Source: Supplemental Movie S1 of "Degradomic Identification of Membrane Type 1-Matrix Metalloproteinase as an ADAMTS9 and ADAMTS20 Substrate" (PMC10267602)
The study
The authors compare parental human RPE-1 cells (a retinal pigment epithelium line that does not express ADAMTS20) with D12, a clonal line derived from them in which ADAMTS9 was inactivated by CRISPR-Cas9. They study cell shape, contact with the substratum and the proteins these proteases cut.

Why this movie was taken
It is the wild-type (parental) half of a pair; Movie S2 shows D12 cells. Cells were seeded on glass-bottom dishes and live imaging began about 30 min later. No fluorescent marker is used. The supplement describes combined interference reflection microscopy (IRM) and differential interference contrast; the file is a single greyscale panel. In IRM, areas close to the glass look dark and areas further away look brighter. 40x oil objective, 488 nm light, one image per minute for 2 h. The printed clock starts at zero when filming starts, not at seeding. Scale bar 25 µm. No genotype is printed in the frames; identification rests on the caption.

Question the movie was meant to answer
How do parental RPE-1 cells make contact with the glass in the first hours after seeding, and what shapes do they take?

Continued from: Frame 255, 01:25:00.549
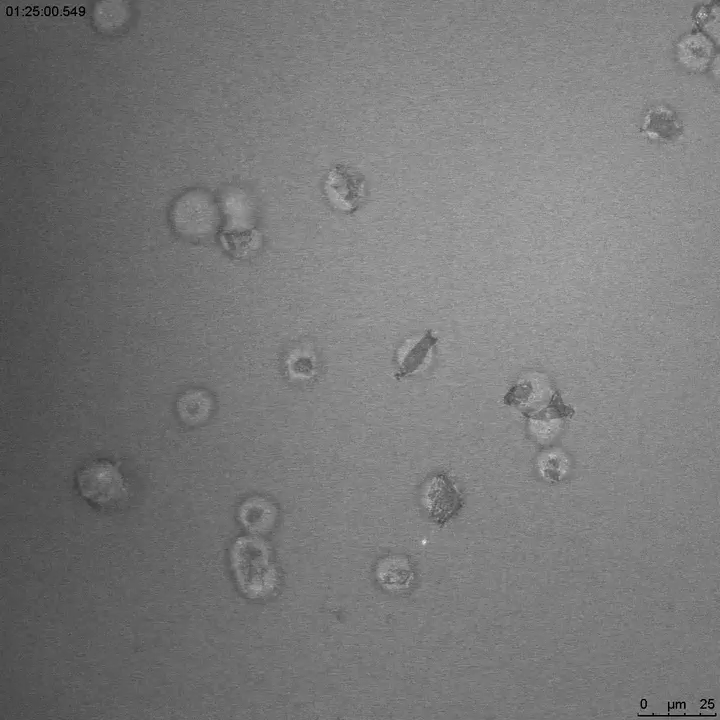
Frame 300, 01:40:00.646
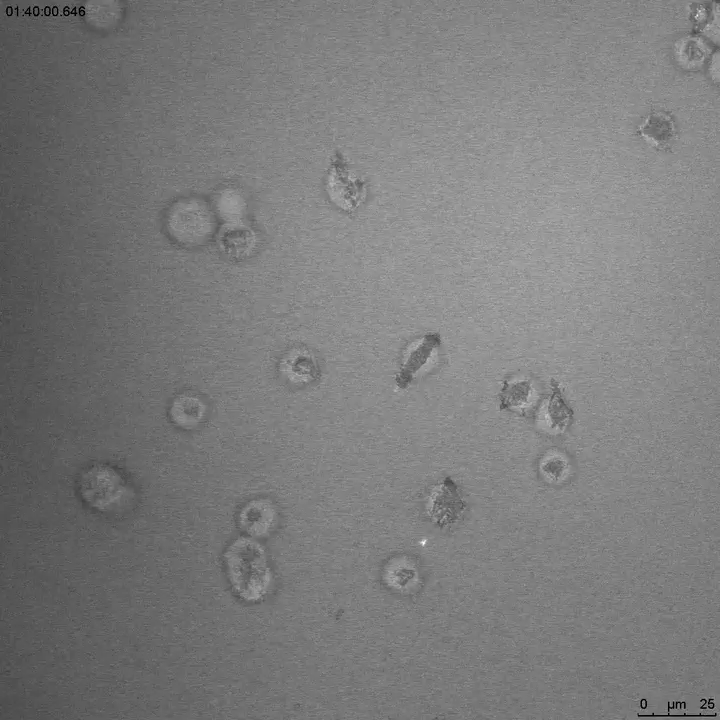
The attached cells continue to elongate at their end contacts, and the right-hand cluster sorts itself into separate cells. The two pointed feet lose their concave link between about 01:27 and 01:30, and each now lies beneath its own body, so two crowded cells probably shared that apparent edge. The sphere below them pushes a dark foot outward by 01:28, holds it until about 01:34, then draws it back to a compact central contact by 01:38–01:40 as a gap opens from its neighbours; its touchdown lasts, but this probe does not.

The former crescent lengthens modestly, to about 21 µm, and its ends broaden into pads, consistent with protrusion and new adhesion at both poles. The oval cell beside the upper-left cluster plants a small dark tip by 01:30 and from 01:35 extends it about 5 µm, so it too is polarising. The formerly angular cell again raises and withdraws points.

Slow attachers also gain: the upper-right edge sphere's spot widens into a broad, mottled footprint by 01:36, and the larger lower-left body's contact grows. The slit-contact cell's scattered marks gather into one patch. The two upper-left spheres still show no footprint.

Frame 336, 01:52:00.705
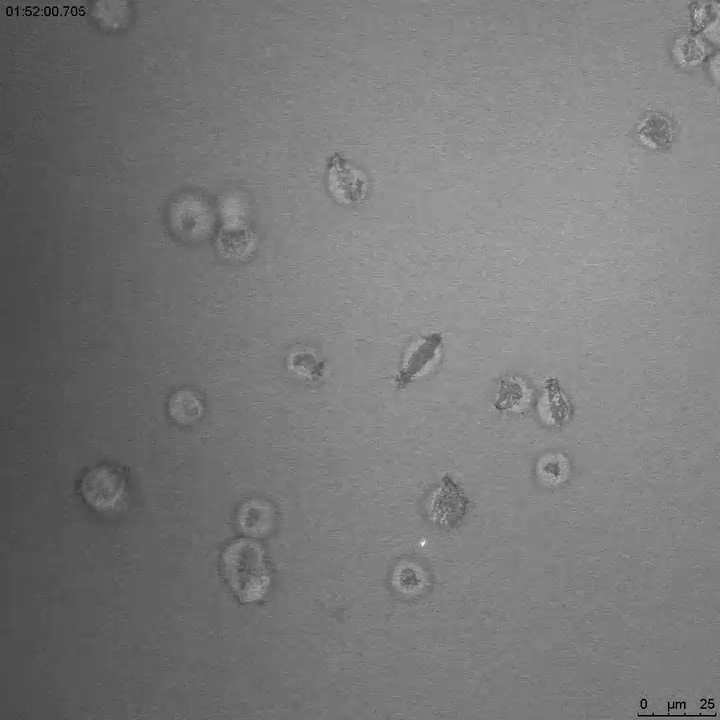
The large sphere in the upper-left cluster finally touches down, more than two hours after seeding. Its underside shows only a faint central spot at 01:42, which is distinct by 01:44 and becomes a compact contact about 4 µm across by 01:48–01:50. Integrins have probably begun to bind and cluster where the curved membrane first came near the glass. By 01:52 the spot is slightly paler and less regular, so the grip may be weakening, though focus could contribute. The smaller sphere beside it still has no footprint.

The formerly angular cell shifts its contact to one side and by 01:52 puts down a dark, pointed foot there, a polarised probe rather than points all round. The upper-right cell likewise gathers its contact into a wedge with one pointed corner by 01:46–01:50, its opposite flank raised. The nearby oval cell withdraws its lower tip and shortens, but its upper tip broadens into a lasting dark pad. The slit-contact cell consolidates a single central patch, whereas an isolated round cell loses almost all of the small contact it has had since the start.

The former crescent holds its length. In the right-hand cluster, the two footed bodies move slightly apart and the outer one loses several points, confirming separate cells.

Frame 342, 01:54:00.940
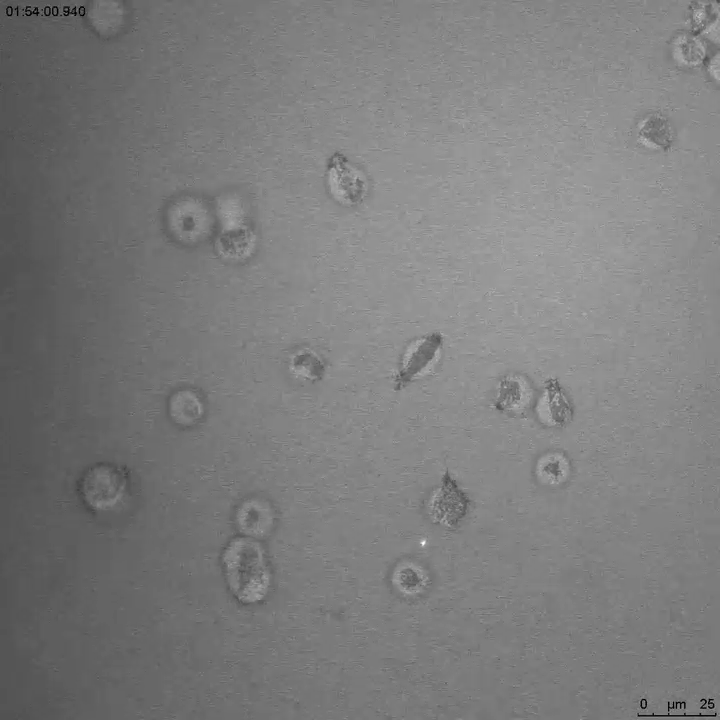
The large sphere in the upper-left cluster still has its new foothold. Its central contact is compact and dark again at 01:53 and 01:54, so the slight paling at 01:52 was brief or a focus effect. The contact remains only about 3–4 µm wide, so attachment has not yet led to spreading. The smaller sphere beside it still has no footprint.

The formerly angular cell blunts the point of its foot by 01:54, but the dark contact there broadens and joins the main footprint. The probe has therefore been kept in part: membrane probably settled behind the point as it drew back, adding grip on that side.

The kite-shaped cell sharpens and extends its upper tip by roughly 2 µm into a thin point, which fits actin-driven protrusion at one corner. The upper-right cell keeps its wedge with one pointed corner and its opposite flank raised, as myosin tension would do where margins are weakly held. The former crescent keeps both end pads and its length.

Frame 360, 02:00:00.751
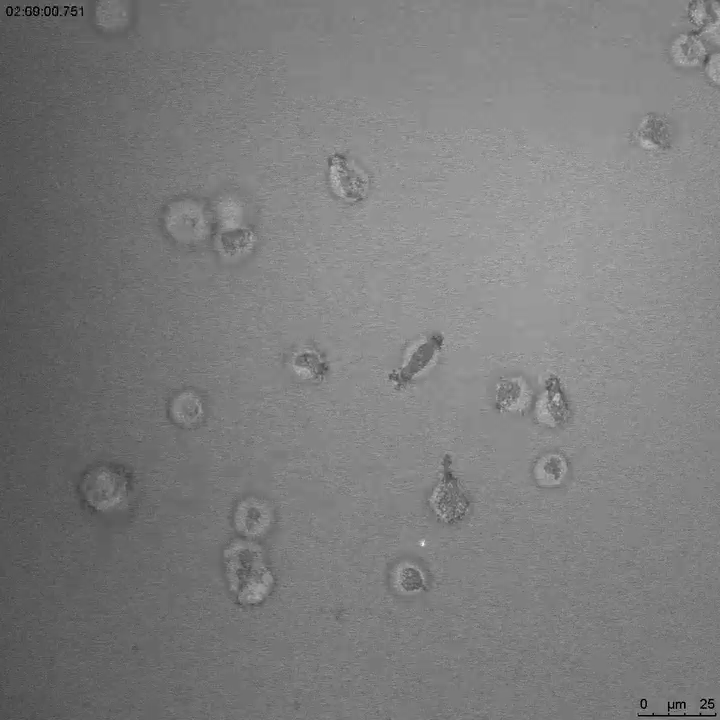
The best-attached cells turn end anchors into longer, firmer protrusions and one slow cell strengthens its grip, while the newest foothold fails. The kite-shaped cell sends a narrow process about 5 µm past its upper corner; it is thin by 01:56 and ends in a dark knob from about 01:58, leaving the cell tadpole-shaped. Actin polymerisation probably drives the advance, and new integrin contacts under the knob hold it. The former crescent widens both end pads, especially the lower one, around a narrower middle without clearly lengthening. The formerly angular cell builds a ragged foot on the side to which its grip had shifted. The slit-contact cell, which had nearly lost its footprint, roughly doubles its contact within six minutes into a broad, dark disc with one small pointed corner, so weak grip can recover late.

The large upper-left sphere's contact pales from 01:56 and is only faint by 02:00: its first adhesions were probably too weak to last.

Two and a half hours after seeding, these parental cells range from untethered-looking spheres to short spindles. Most grip through small, shifting contacts, and none has flattened into a broad sheet.

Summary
Parental RPE-1 cells held on to glass through small, discrete contacts that they repeatedly gained, lost and moved. Probably actin-driven protrusions probe the glass, integrins hold some of them, and myosin tension peels off weaker contacts; none of these molecules is visible here. At the start (about 30 min after seeding), the cells ranged from spheres without footprints to a crescent with two pointed ends. The crescent filled in between its footholds by 00:26 (about 113 µm² of contact), lost one end at about 00:32–00:34, became a triangle by 00:37 and a strip by about 00:47 (about 45 µm²). It lengthened to roughly 21 µm by 01:40 and widened its end pads by 02:00, ending with about the contact area it began with. Another cell went from spindle to kite (01:22) to tadpole (02:00). Slower cells probed around a core. Three spheres gained contacts that lasted: one in the lower-left pair from about 00:34, one near the upper-right edge from about 01:20 and the tethered sphere from 01:22–01:25. Another touched down by 01:44 but had nearly let go by 02:00. The slit-contact cell's footprint faded from about 00:30, then regathered and roughly doubled between 01:54 and 02:00.

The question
Partly answered. Parental cells mostly begin with a compact central contact under a raised rim (00:00, 00:13), then shift it off-centre, add pointed feet and hold between a few anchors. Better-attached cells become triangular, kite-shaped, spindle-like or tadpole-shaped (00:37, 01:25, 02:00); others stay round or star-shaped, and at least one sphere never shows a footprint. No cell flattens broadly by 02:00, about 2.5 h after seeding. The movie shows closeness to glass, not adhesion strength or composition. In the paired D12 movie, most cells stay spherical, with only a few small central contacts. That fits weaker attachment without ADAMTS9, but each movie is one field of about 20 cells or fewer, some cut off at its edge, and D12 is one clone. Neither gives reliable proportions or proves the cause; that needs quantified replicates and rescue.

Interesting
1. The crescent's final axis is not its original one. After one end let go, its contact shrank, rotated to a diagonal and then lengthened (00:13, 00:37, 01:25). Losing an anchor may allow polarity to be reset. The sequence is clear, but comes from one cell. Paxillin and myosin II reporters, with laser cutting of one end, could test it.

2. The right-hand cluster's sphere travelled around its neighbours for over an hour before gripping the glass, and did so after staying near one spot for several minutes. Cell–cell tethers may keep unattached cells near the surface, or neighbours may drag them. I am confident of the movement, less so of the cause. Membrane labelling, cadherin blocking and gentle flow would help.

3. Two small-contact cells had opposite fates. One isolated round cell's central contact paled over the two hours and was almost gone by 01:52, while the slit-contact cell nearly lost its footprint and then rebuilt it. The fading cell may lack suitable matrix, be damaged, or be held back by cortical tension; a small tilt or focus change could add to its paling, and whether the 488 nm light contributes is unknown. Unilluminated fields, fibronectin-coated glass, a viability dye and low-dose blebbistatin (imaged away from blue light) could separate these.

